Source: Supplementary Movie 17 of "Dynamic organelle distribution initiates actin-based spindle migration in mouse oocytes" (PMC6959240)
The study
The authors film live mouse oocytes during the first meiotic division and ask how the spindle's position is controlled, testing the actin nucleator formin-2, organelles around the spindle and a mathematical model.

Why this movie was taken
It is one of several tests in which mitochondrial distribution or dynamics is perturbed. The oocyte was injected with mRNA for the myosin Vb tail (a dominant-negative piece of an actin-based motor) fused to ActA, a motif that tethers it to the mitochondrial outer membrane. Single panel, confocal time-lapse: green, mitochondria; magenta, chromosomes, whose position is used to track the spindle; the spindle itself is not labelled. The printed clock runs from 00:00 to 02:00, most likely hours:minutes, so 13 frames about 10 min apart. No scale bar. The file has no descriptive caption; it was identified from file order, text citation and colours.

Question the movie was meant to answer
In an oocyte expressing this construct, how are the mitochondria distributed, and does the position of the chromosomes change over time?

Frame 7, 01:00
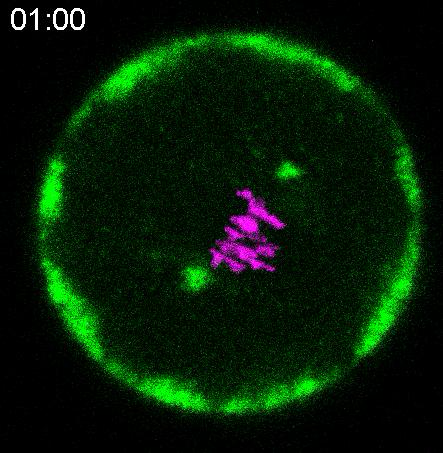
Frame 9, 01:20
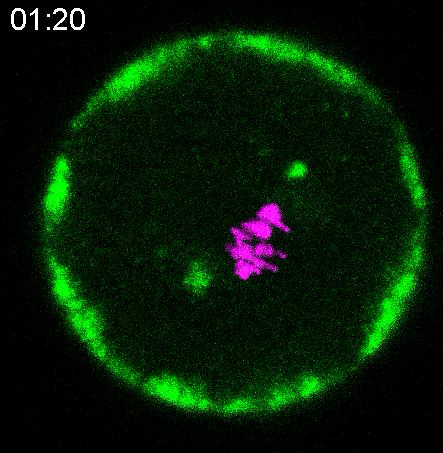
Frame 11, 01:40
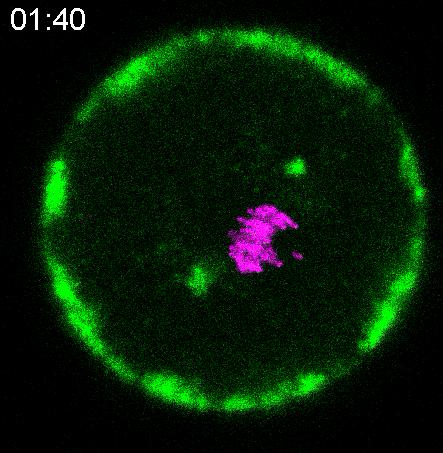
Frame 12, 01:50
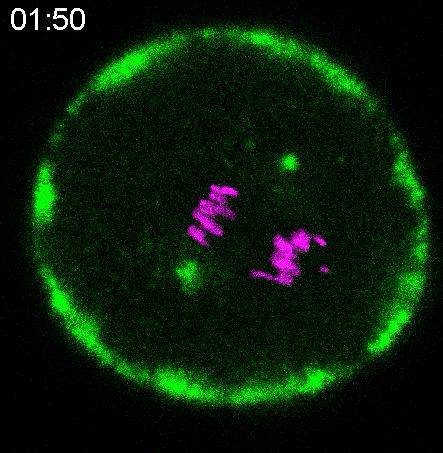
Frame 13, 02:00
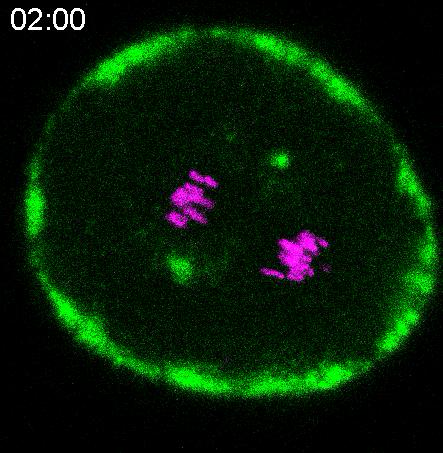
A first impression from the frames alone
The cortex responds to a central anaphase spindle within about 10 minutes, bulging mainly at one pole. Frames: the oocyte is round at 01:40, longer along the division axis at 01:50, and egg-shaped at 02:00. It bulges mainly beyond the nearer set, yet that set is still roughly a third of a cell diameter from its cortex. Established: anaphase chromatin and spindle signals can reshape the contractile cortex, usually at close range in polar body extrusion. Inference: a small off-centre offset may be amplified into a strongly polarised shape, by relaxation at the nearer pole or contraction on the flanks. By rough measurement, the line through the spindle equator meets the flattened stretch on the upper flank at or near its middle. That flattening could therefore be an early, shallow furrow, contrary to note 7, which placed both flattened stretches on the flanks of the nearer set rather than squarely at the equator. The lower flank is less clear.

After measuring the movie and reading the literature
Mouse egg turns egg-shaped as chromosomes separate centrally
In the one mouse oocyte filmed, the round cell became egg-shaped within 20 minutes of its chromosomes starting to separate near the centre, with the sides narrowing and the end nearer the chromosomes extending away from them; the cause was not tested.

The tests that would settle the cause cannot be run here: there is no contractile or spindle label, no third dimension, no later frames and no second cell. All that follows rests on 1 of 1 oocyte with an anaphase.

In mouse oocytes the first meiotic spindle normally moves to the cortex before pushing out a small polar body. In this oocyte, whose mitochondria are tethered to a myosin Vb tail and lie at the cortex, the chromosomes separate near the centre. The cell, round for 100 minutes (aspect ratio 1.00-1.02), reaches 1.06 when separated sets first appear and 1.13 ten minutes later, elongating nearly along the division axis. The nearer set remains 0.36 of a diameter from the outline. That much of the observation is confirmed.

Where the cell bulges depends on the reference. In image coordinates both ends move out about equally. Measured from the spindle midpoint or from two interior clumps, the nearer end extends by 33-37 pixels and the farther end hardly moves, at all three thresholds. The first reader's one-sided bulge therefore holds relative to spindle and cytoplasm. Rigid drift alone is rejected because patches at opposite ends separate.

The flattening is equally frame-dependent. At the last frame the flattest points lie toward the nearer set, yet the loss of width since metaphase centres near the equator when aligned on the spindle. A shallow equatorial furrow is neither shown nor excluded.

The proposed amplification is not supported. The spindle midpoint becomes more central, its offset falling from 25 to 19 pixels in the last step, and the smaller half's estimated share of volume rises from 0.37-0.39 to 0.40-0.42.

Early cytokinetic narrowing is the simplest explanation, at about 60%. Relaxation at the nearer pole, about 25%, fits the one-sided extension as well. Tilt is less likely, though estimated volume falls 3%.

None of five other movies opened contains an anaphase, so repetition and the role of the tethered mitochondria are untested.

The source paper prints this oocyte at 2:00 with an egg-shaped outline (Fig. 4j) but I found no comment on its shape in text or supplements; Supplementary Figs 2 and 6 show only round oocytes with this construct. The nearest paper opened, PMC7341875, describes off-centre narrowing that gives the appearance of bulging when anaphase spindles move slowly. What remains new is small: a bilateral, pre-furrow shape change in one such oocyte, during which the spindle becomes more central.

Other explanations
1. Relaxation of the nearer pole, alone or with flank contraction (about 25%). For: the nearer tip extends 33-35 px from the spindle midpoint while the farther does not; curvature is highest there. Against: flanks also narrow; the set is a third of a diameter away. Not separable without reporters.
2. Tilt or focal-plane change (about 7%). For: single plane; a 3% fall in estimated volume. Against: 100 min of stable outline, section area changes by about +2% from 01:40 to 02:00, both sets and both clumps stay visible.
3. Contact with zona, neighbour or holder (about 5%). Not visible in this channel. Against: onset and axis match anaphase. For: Movie 2 shows a local outline deformation without anaphase.
4. Mechanical effect of mitochondria tethered at the cortex (about 3% as main cause). Against: patches were uneven during 100 min of roundness. No control anaphase exists here.
Rigid drift alone is rejected: opposite cortical patches separate and the cell changes shape.

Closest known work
PMC7341875 (opened; nearest): Nampt-depleted mouse oocytes with slow anaphase spindles do not form a protrusion; ingression is off-centre toward the leading pole and the narrowing gives an apparent bulge. Same: shape change without spindle arrival at the cortex, flattening nearer one set. Differs: other perturbation, unilateral, followed through furrowing. Left as new: bilateral pre-furrow shape measured in one oocyte with cortex-tethered mitochondria, and the spindle becoming more central as it occurs.
PMC6168559 (opened): central anaphase spindles either migrate to the cortex or give near-symmetric cleavage; two-sided furrowing with central spindles.
PMC3256179 (opened): central chromosomes at anaphase give symmetric furrows under raised cAMP; no early curvature map in passages read.
PMC8490981 (abstract only): polar loss of actomyosin and an equatorial belt are separable in mitotic exit.
PMC3179692 and PMC8448345 (abstracts only): meiosis II, spindle near the cortex.

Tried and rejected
Threshold 40 failed because the ring was not closed and the first radial script crashed there; outputs at 40 discarded. Six-harmonic curvature follows mitochondrial patches even in round frames 9 and 11 (minima 0.64-0.88), so 3-4 harmonics are used. My first draft said the bulge was not one-sided and that flattening was displaced from the equator; the reference-frame test showed both depend on the frame chosen, so both were narrowed. My first novel case (offset amplified) was dropped because volume share and offset went the other way. The lower-left patch match at 01:50 (-24 px, NCC 0.92) and low-texture cytoplasm matches are unreliable and not used. Five other movies gave no control anaphase. Searches for mitotic membrane elongation or polar relaxation papers did not return them.

